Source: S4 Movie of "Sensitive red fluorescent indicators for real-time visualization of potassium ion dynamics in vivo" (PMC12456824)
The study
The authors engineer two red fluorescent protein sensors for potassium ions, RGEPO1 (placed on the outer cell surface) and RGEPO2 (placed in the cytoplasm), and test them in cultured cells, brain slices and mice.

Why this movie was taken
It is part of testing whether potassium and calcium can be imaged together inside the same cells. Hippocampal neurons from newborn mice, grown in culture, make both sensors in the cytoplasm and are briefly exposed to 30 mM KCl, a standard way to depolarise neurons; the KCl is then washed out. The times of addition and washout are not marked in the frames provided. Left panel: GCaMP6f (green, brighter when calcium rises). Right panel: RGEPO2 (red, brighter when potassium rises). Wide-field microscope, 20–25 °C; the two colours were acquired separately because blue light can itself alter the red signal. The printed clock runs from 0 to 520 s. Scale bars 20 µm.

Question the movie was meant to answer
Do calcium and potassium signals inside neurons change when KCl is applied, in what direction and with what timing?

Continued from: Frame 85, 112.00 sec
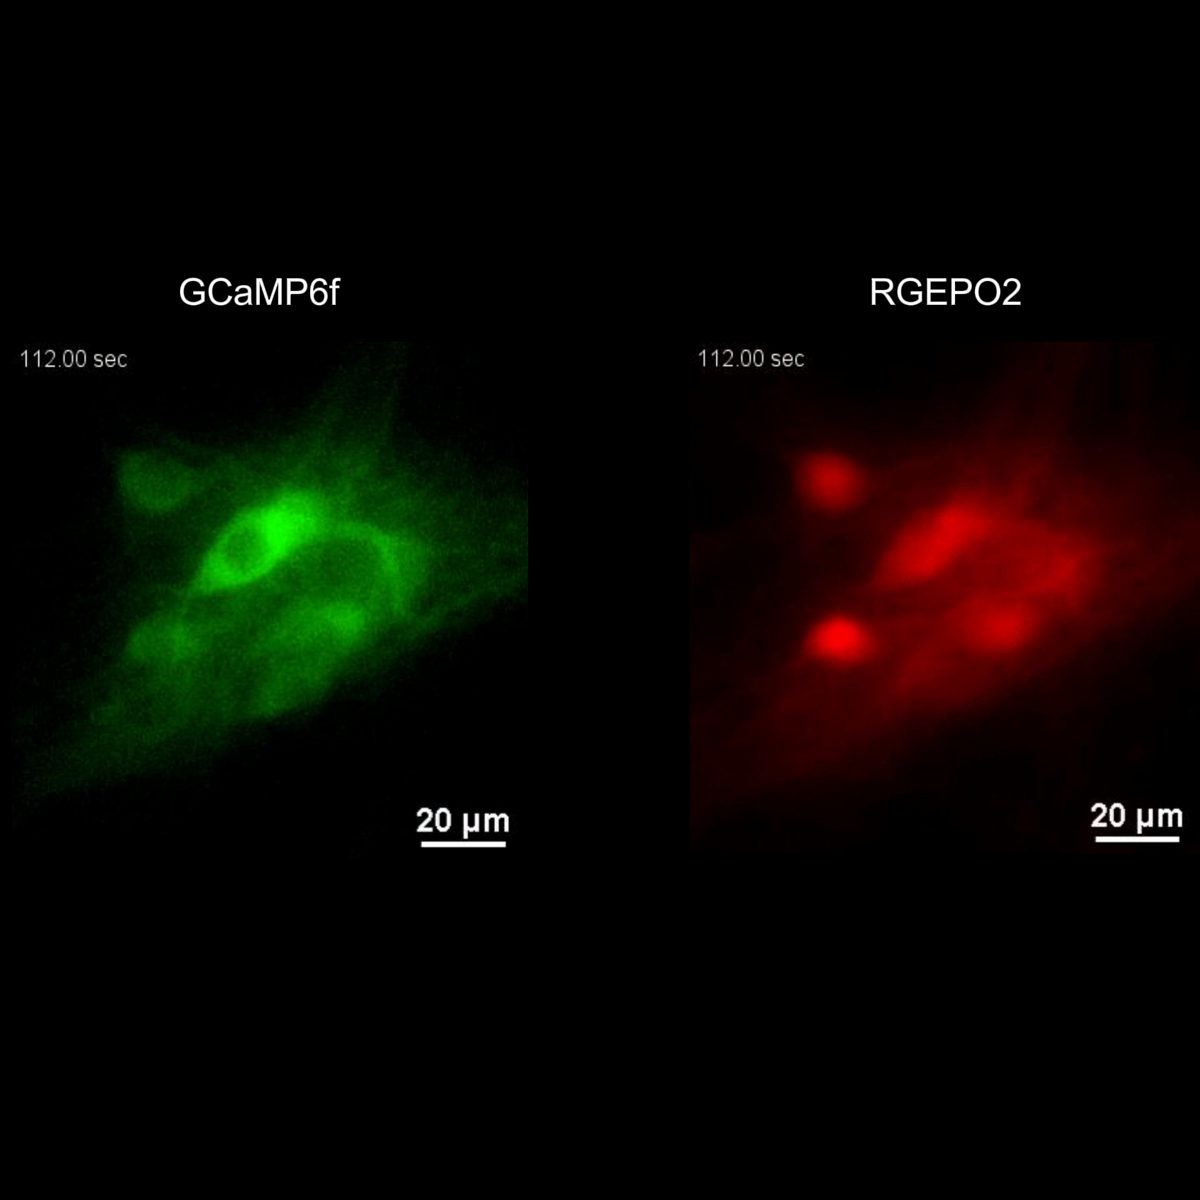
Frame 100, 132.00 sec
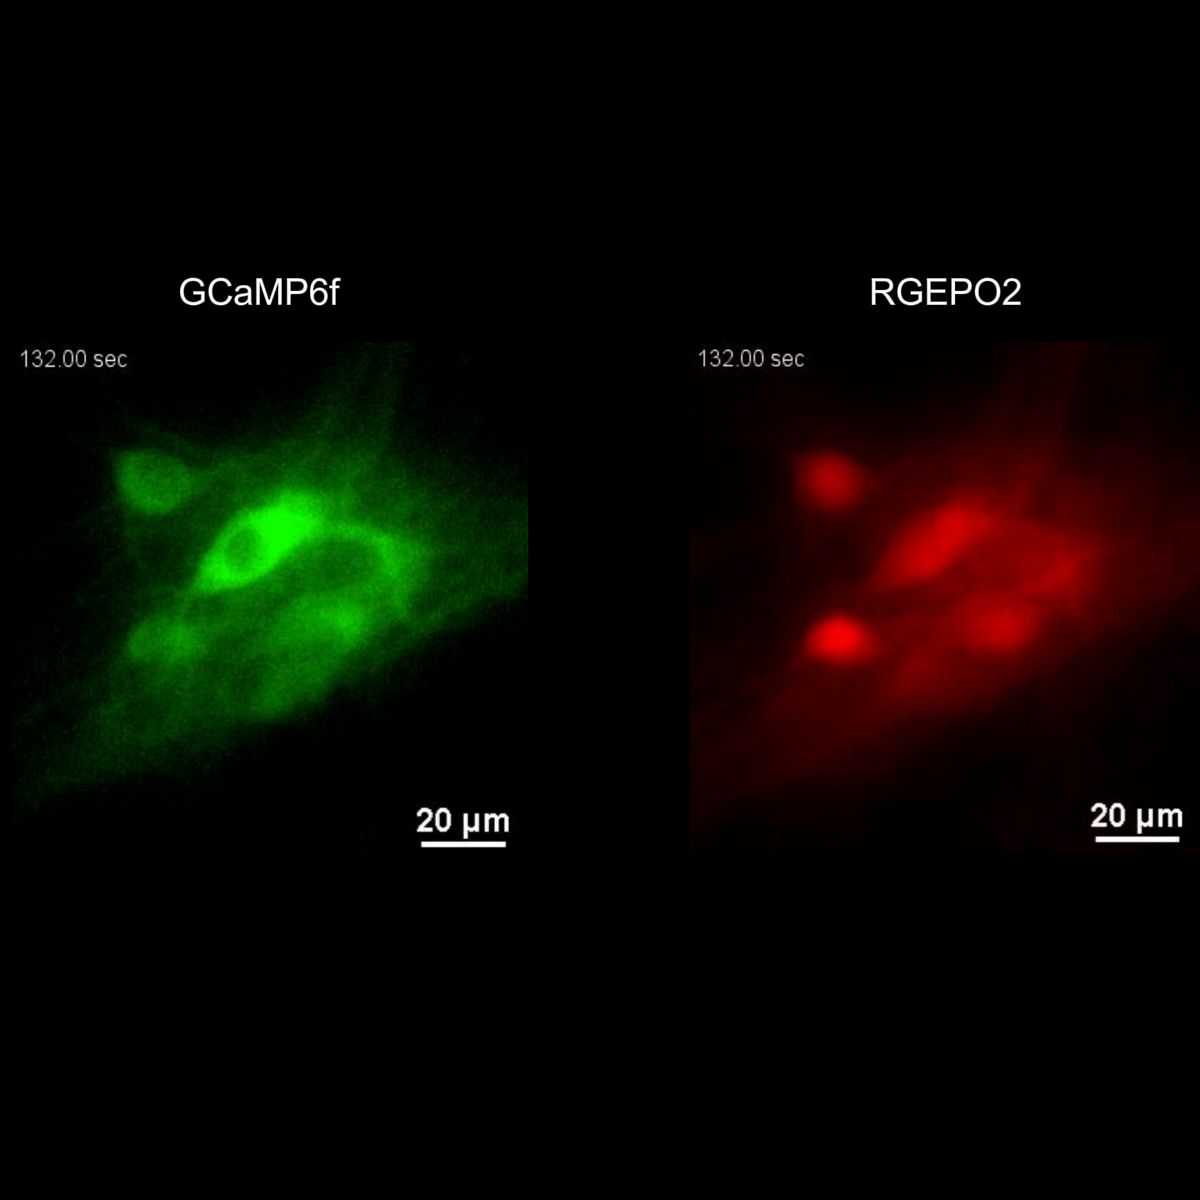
The neurons keep loading calcium slowly even after the 0 mM KCl label marks washout at 118 s. GCaMP6f climbs gradually to 132 s in the elongated soma and its large neighbour, and proportionally most in the upper compact cell, which gains over half. Repolarisation should close voltage-gated calcium channels and let calcium fall, so KCl has probably not yet cleared from the membranes, or mitochondrial release and impaired extrusion are sustaining the rise.

The label also suggests that the cells remained in KCl throughout the first calcium decline, so the falling external KCl suggested at 56 and 60 s now looks unlikely and channel inactivation more likely.

RGEPO2 regains about half of its dip by 114 s, which confirms that part of that step was flicker. It then falls steadily by a further 8% or so in all somata, reaching about 78% of its level before KCl, and the processes follow. Potassium loss that continues while the cells stay depolarised fits, with acidification or bleaching as possible contributors. If "0 mM" means no external potassium at all, the Na⁺/K⁺-ATPase would be starved of its substrate and refilling would stall.

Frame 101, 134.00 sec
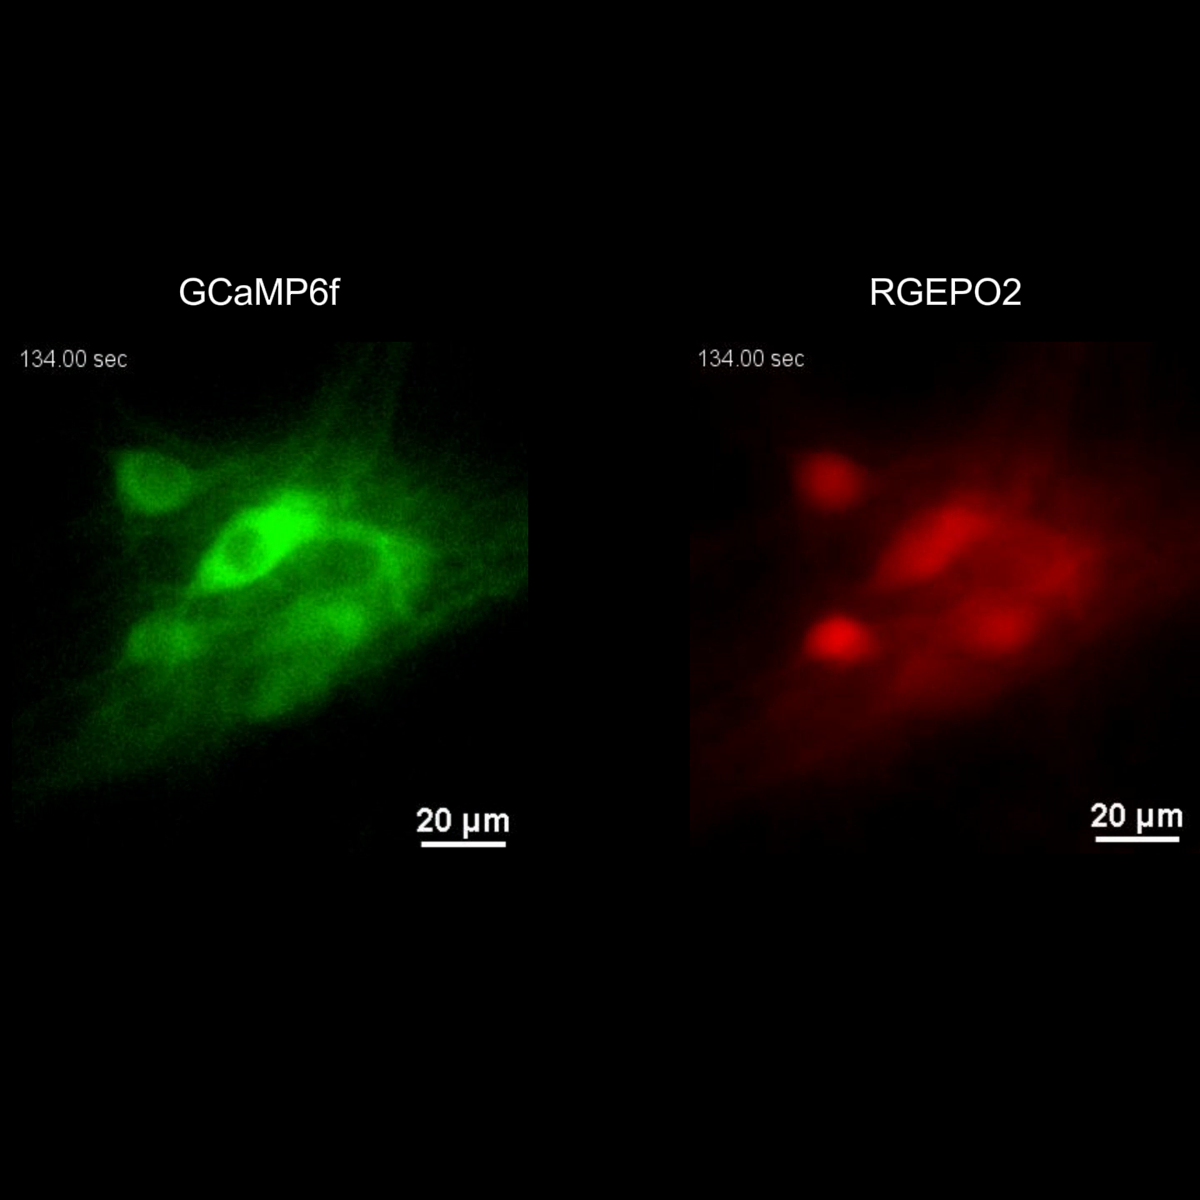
The neurons hold their calcium high across these 2 s, so there is no sign yet that washout has repolarised them. GCaMP6f changes by no more than about 2% in the elongated soma, its neighbours, the lower somata and the compact cells. If calcium channels were closing together, all cells should begin to dim.

RGEPO2 drops by about a tenth in the same interval, in every soma, the processes and the haze alike, including the lower compact cell, which has now come out of saturation. This repeats the one-image, field-wide dips seen at 40, 84 and 112 s, so most of it is probably brightness flicker rather than a burst of potassium efflux, which could hardly be equal in cells of different size. The slow decline underneath probably continues. If external potassium is falling, its equilibrium potential becomes more negative, and potassium channels still open would carry more efflux, repolarising the cells while lowering internal potassium. One interval this disturbed cannot show whether that has started.

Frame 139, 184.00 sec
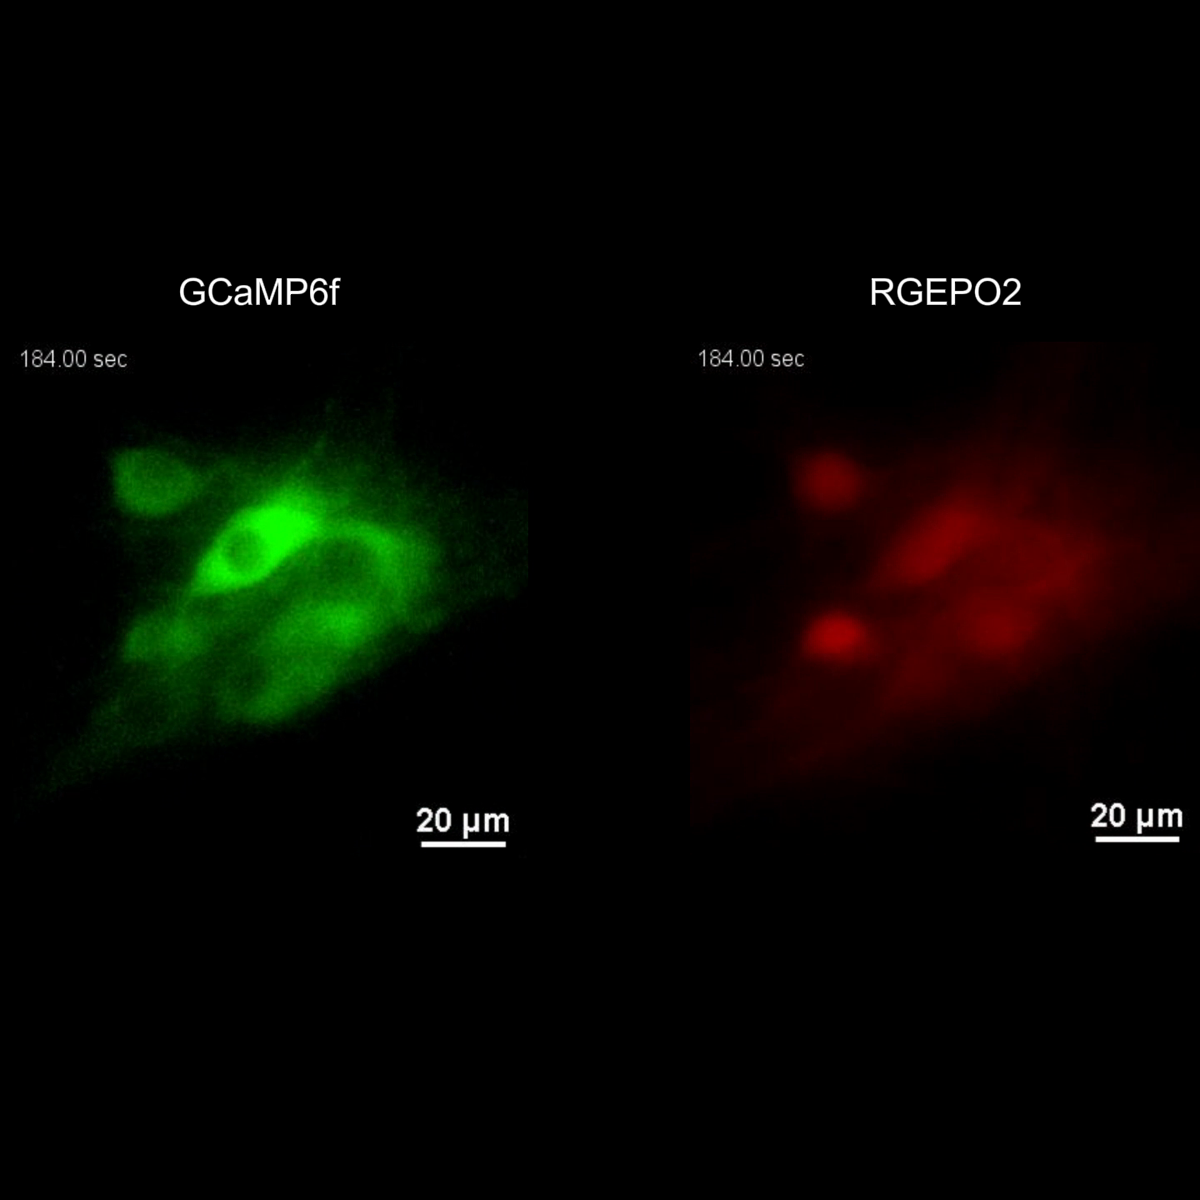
The neurons pass a second, slower calcium peak at about 146 to 152 s and then begin to clear it, while the potassium signal keeps falling. By 184 s GCaMP6f has barely dropped in the elongated soma, but it is about 10% below its peak in the lower soma, 20 to 27% below in the large neighbour's rim and the compact cells, and over 60% below in the outlying processes. Thin processes and small cells lead, as their larger membrane area per volume predicts, and this fits repolarisation half a minute after the washout label.

RGEPO2 declines smoothly by about a third in every soma, to roughly half its level before KCl, with processes and haze close behind. In cultured cortical neurons driven by bicuculline, a potassium sensor likewise kept falling into washout, reaching its minimum after about 3.5 min, later than the pH minimum at about 2.2 min (PMC11178854). Potassium loss is thus plausible. Yet cells of different size fall by nearly the same fraction, so acidification or field-wide dimming must remain possible. A stalled Na⁺/K⁺-ATPase, if external potassium is truly near zero, would let loss continue unopposed.

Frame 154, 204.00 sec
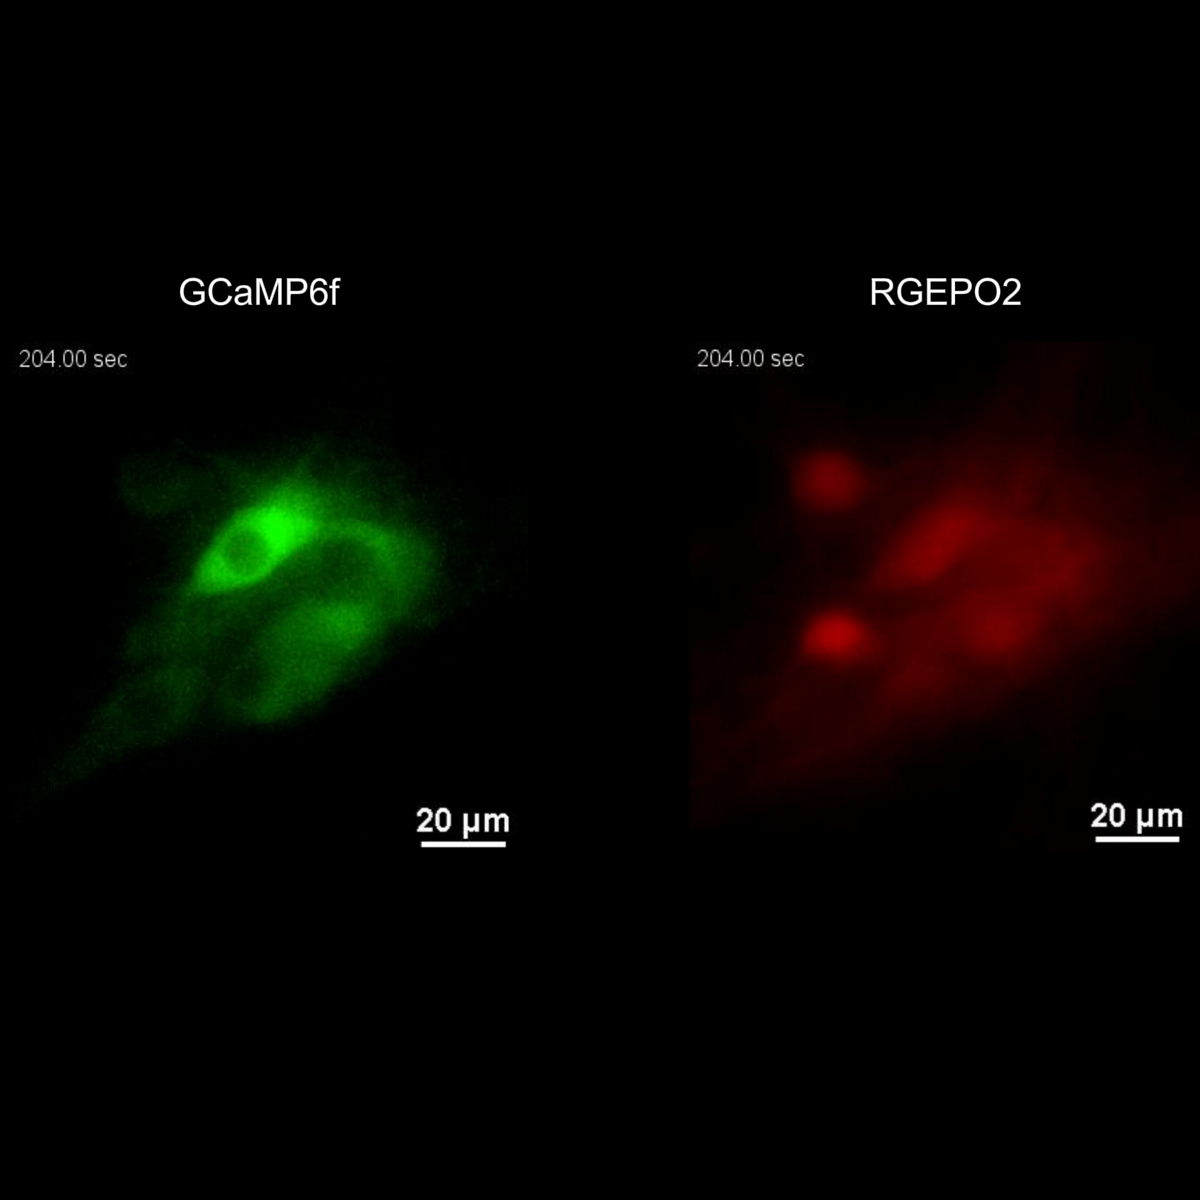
The two compact round cells now clear most of their calcium, while the larger neurons keep much of theirs. A slow decline in both compact cells steepens after about 184 s. By 204 s GCaMP6f in the upper one is down by nearly four fifths, and the lower one can no longer be told from the haze around it. The lower somata and the large neighbour's rim lose about a quarter to a third, and the elongated soma only about a tenth. Washout has probably repolarised the compact cells, closing their calcium channels so that extrusion wins. The small cells may clear faster because they have more membrane per volume, whereas larger somata may carry bigger mitochondrial loads or remain partly depolarised.

The compact cells keep their RGEPO2, which argues against membrane rupture and sensor leakage. Apart from one-image dips, RGEPO2 levels off after about 186 s near half its level before KCl, in every soma. Levelling just as calcium clears fits repolarised cells whose potassium channels have closed, but without uptake strong enough to refill them. It weakens the stalled-pump idea at 184 s only a little.

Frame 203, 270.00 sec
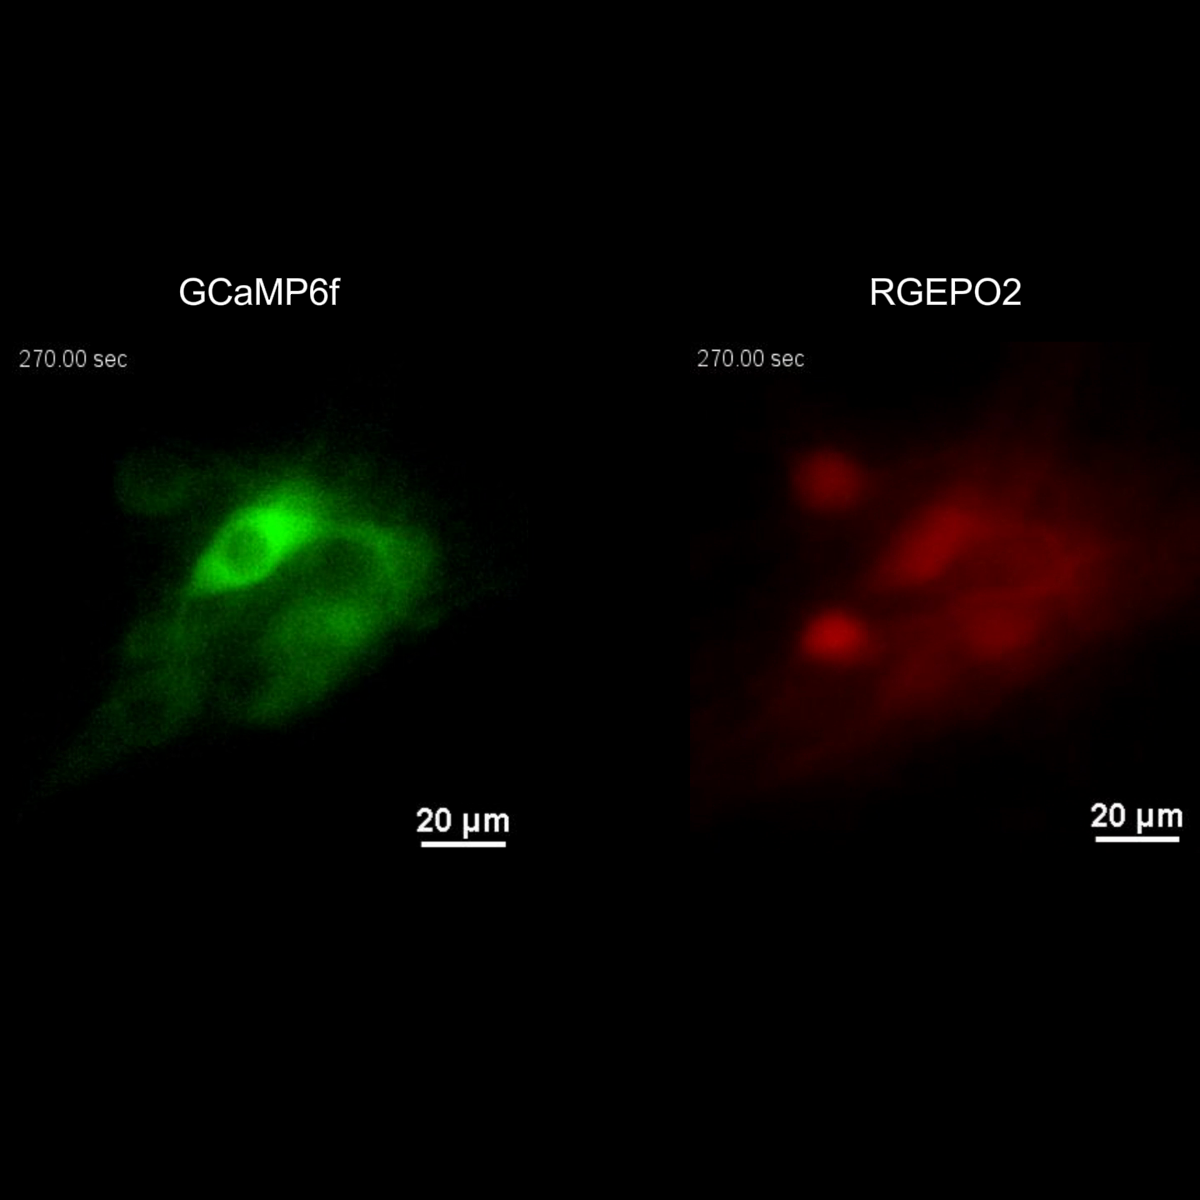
The larger neurons continue to clear calcium, then brighten again, so washout has not produced a lasting return to rest. GCaMP6f falls to about 230 s in the elongated soma, its large neighbour and the lower somata. At 236 s it jumps by roughly a quarter across the whole group in one 2 s interval, then rises further to about 270 s. The elongated soma nearly regains its brightness of 204 s, the lower somata recover only partly, and the upper compact cell brightens faintly.

From the jump onward all cells also fluctuate together by 10 to 20% between images. Synchronous network firing restarting after washout could cause both, but unstable illumination could too. The further rise differs between cells, so some real reload is likely. Mitochondrial calcium release is one source, and sodium loading is another: in suprachiasmatic neurons it slows calcium clearance and enhances the slow tail after high potassium (PMC6801571).

RGEPO2 stays near half its level before KCl in somata and haze, with no clear refilling. The potassium signal therefore shows no change matching the calcium dip and reload, although bleaching could mask a small recovery.

